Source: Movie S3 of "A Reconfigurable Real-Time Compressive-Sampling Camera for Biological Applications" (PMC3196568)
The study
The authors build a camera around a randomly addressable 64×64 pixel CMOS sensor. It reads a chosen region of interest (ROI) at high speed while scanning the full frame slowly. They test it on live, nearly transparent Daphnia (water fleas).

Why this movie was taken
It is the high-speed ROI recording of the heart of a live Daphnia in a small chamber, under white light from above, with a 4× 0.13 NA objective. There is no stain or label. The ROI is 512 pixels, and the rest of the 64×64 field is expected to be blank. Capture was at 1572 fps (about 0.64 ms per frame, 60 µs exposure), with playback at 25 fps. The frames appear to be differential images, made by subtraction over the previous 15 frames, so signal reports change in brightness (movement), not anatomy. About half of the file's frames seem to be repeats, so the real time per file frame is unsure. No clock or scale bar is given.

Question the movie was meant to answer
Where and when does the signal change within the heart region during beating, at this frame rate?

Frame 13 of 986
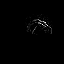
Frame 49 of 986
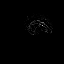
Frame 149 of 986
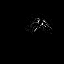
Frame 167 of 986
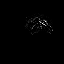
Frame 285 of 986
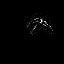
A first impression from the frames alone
Two wall spots light up as a pair at refilling onset and move apart: a candidate ostium opening. Seen: as inner motion starts in refilling, two round spots become among the brightest signals of the stroke (141). By frame 149 they are about 40% farther apart by eye; the upper stays with the crest and the lower with the inner row. The same pair, widely spaced, appears at 433 and 719. The notes treated the lower spot alone as a fold or ostial lip, not as one of a separating pair. Established: Daphnia ostia are paired slits that open as the heart relaxes. Inference: two borders parting at the start of filling is what an opening slit would look like. Widening of the wall between two high-contrast points would look the same, and each spot is only a few sensor pixels wide.

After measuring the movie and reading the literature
A notch widens in a refilling water-flea heart
In all three complete refillings filmed in one water flea's heart, two spots on either side of a notch in the upper wall moved about 40% farther apart in 5 milliseconds, more than the neighbouring wall stretched, but the movie cannot show whether an inlet valve opens there or a fold flattens.

A water flea's heart is a single muscular sac that refills through a pair of slits, the ostia. The first reader proposed that two spots parting at the start of refilling could be the borders of such a slit. The tests that would decide this, raw magnified video and tracers, cannot be run on these data, and one that could be tried, the spots returning at contraction, was not met in any beat. The motion is real; the identity is open.

The spots lie on either side of a notch between the dorsal crest and the stronger flank. Between frames 141 and 149 their distance grows by 40%, as the reader judged. Aligned at onset, the three complete refillings give +47%, +33% and +39% over 5 ms. The clock is secure: a beat is 182 ms here and 183 ms in the simultaneous full-frame movie, which shows the pair in 46 frames. That is the same heart, so one animal in all.

The reader's own refutation was that the spots might part only as the wall stretches. They do not: the lower spot's distance to the flank's outer edge grew 4 to 7%, and both spots' distances to the opposite bar stayed within 6%. The crest side parts from the flank as a unit. Later a signal lights within the gap in all three beats, and full-stroke frames show a closed but notched outline.

Several measurements go against a valve. The spots do not light together: the lower leads by 9 to 10 ms in three of three beats, and first moves towards the notch before reversing. That fits a travelling wave as well. At contraction a single C-shaped line lights at the notch. The display appears one-signed, hiding half of the changes, and the subtraction window is longer than the event. A simulated flattening fold also gives two spots. D. magna ostia are lateral, though shaped as a V-shaped trench, so one should not sit on the outline unless the animal is rolled.

The passages of the paper that I read describe a wave and no ostia. Matching its plotted traces to pixels shows its three regions lie on the flank beside the lower spot, so the neighbouring timing is published and the parting pair is not. Opening of ostia on relaxation is textbook. What is left as new is a local, timed widening at a notch in one heart; I rate a fold slightly likelier than an ostium.

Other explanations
(a) Flattening of a continuous fold or attachment, about 40%. FOR: a notch persists in the dilated outline; a simulated widening fold in a one-signed 15-frame difference also shows two bright spots with little between (images; its separation score was noisy and is not used). AGAINST: nothing decisive.

(b) Two fronts of the relaxation wave reaching unrelated structures, projected together, about 20%. FOR: L lights 9-10 ms before U and reverses direction; the paper reports a wave; NA is low. AGAINST: parting of similar size and timing in 3 of 3, and the flank's outer edge moves with L.

(c) Plain wall stretch, about 5%. AGAINST: L-flank +4 to +7% and bar distances within 6%, vs +33 to +47% between spots. The U-flank distance also grew 20-26%, which is expected if the notch opens.

(d) Old and new position of one object in the subtraction, about 5%. AGAINST: both spots move, in opposite directions; a one-signed display would not show both. Not fully excluded because the window is longer than the event.

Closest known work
Nearest, opened: PMC6147405. D. magna has one pair of lateral ostia, each of paired valves forming a V-shaped trench. Same candidate structure; it is anatomy without beat-by-beat motion in the passages read. What is left as new is only the timed local widening at a notch; its identity as an ostium is not shown.
PMC7552287 (opened): 200 fps Daphnia heart video; says haemolymph re-enters through ostia; measures diameters.
PMC9265036 (opened by keyword): chamber size in systole/diastole; returned passages have no ostium.
PMC3196568 (source, opened): contractile wave, no ostium in passages read.
PMC6121077 (search result only): mosquito heart flow.
Opening of ostia in diastole is established knowledge. Older, non-open literature could not be searched.

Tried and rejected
Repeat-frame time error: kept frames all differ and S2 gives the same beat length. Simultaneous lighting of the pair: rejected, L leads by 9-10 ms in 3 of 3. Spots returning at contraction: not seen. Uniform stretch and single moving object: unlikely. Long-run +62%: kept only as a less safe figure. Fig 13B already plotting the spots: rejected, its regions are beside them. S1 at higher zoom: no ostium resolved; S1 shows eggs that Fig 12A does not, so it may be another recording. S5 not opened.

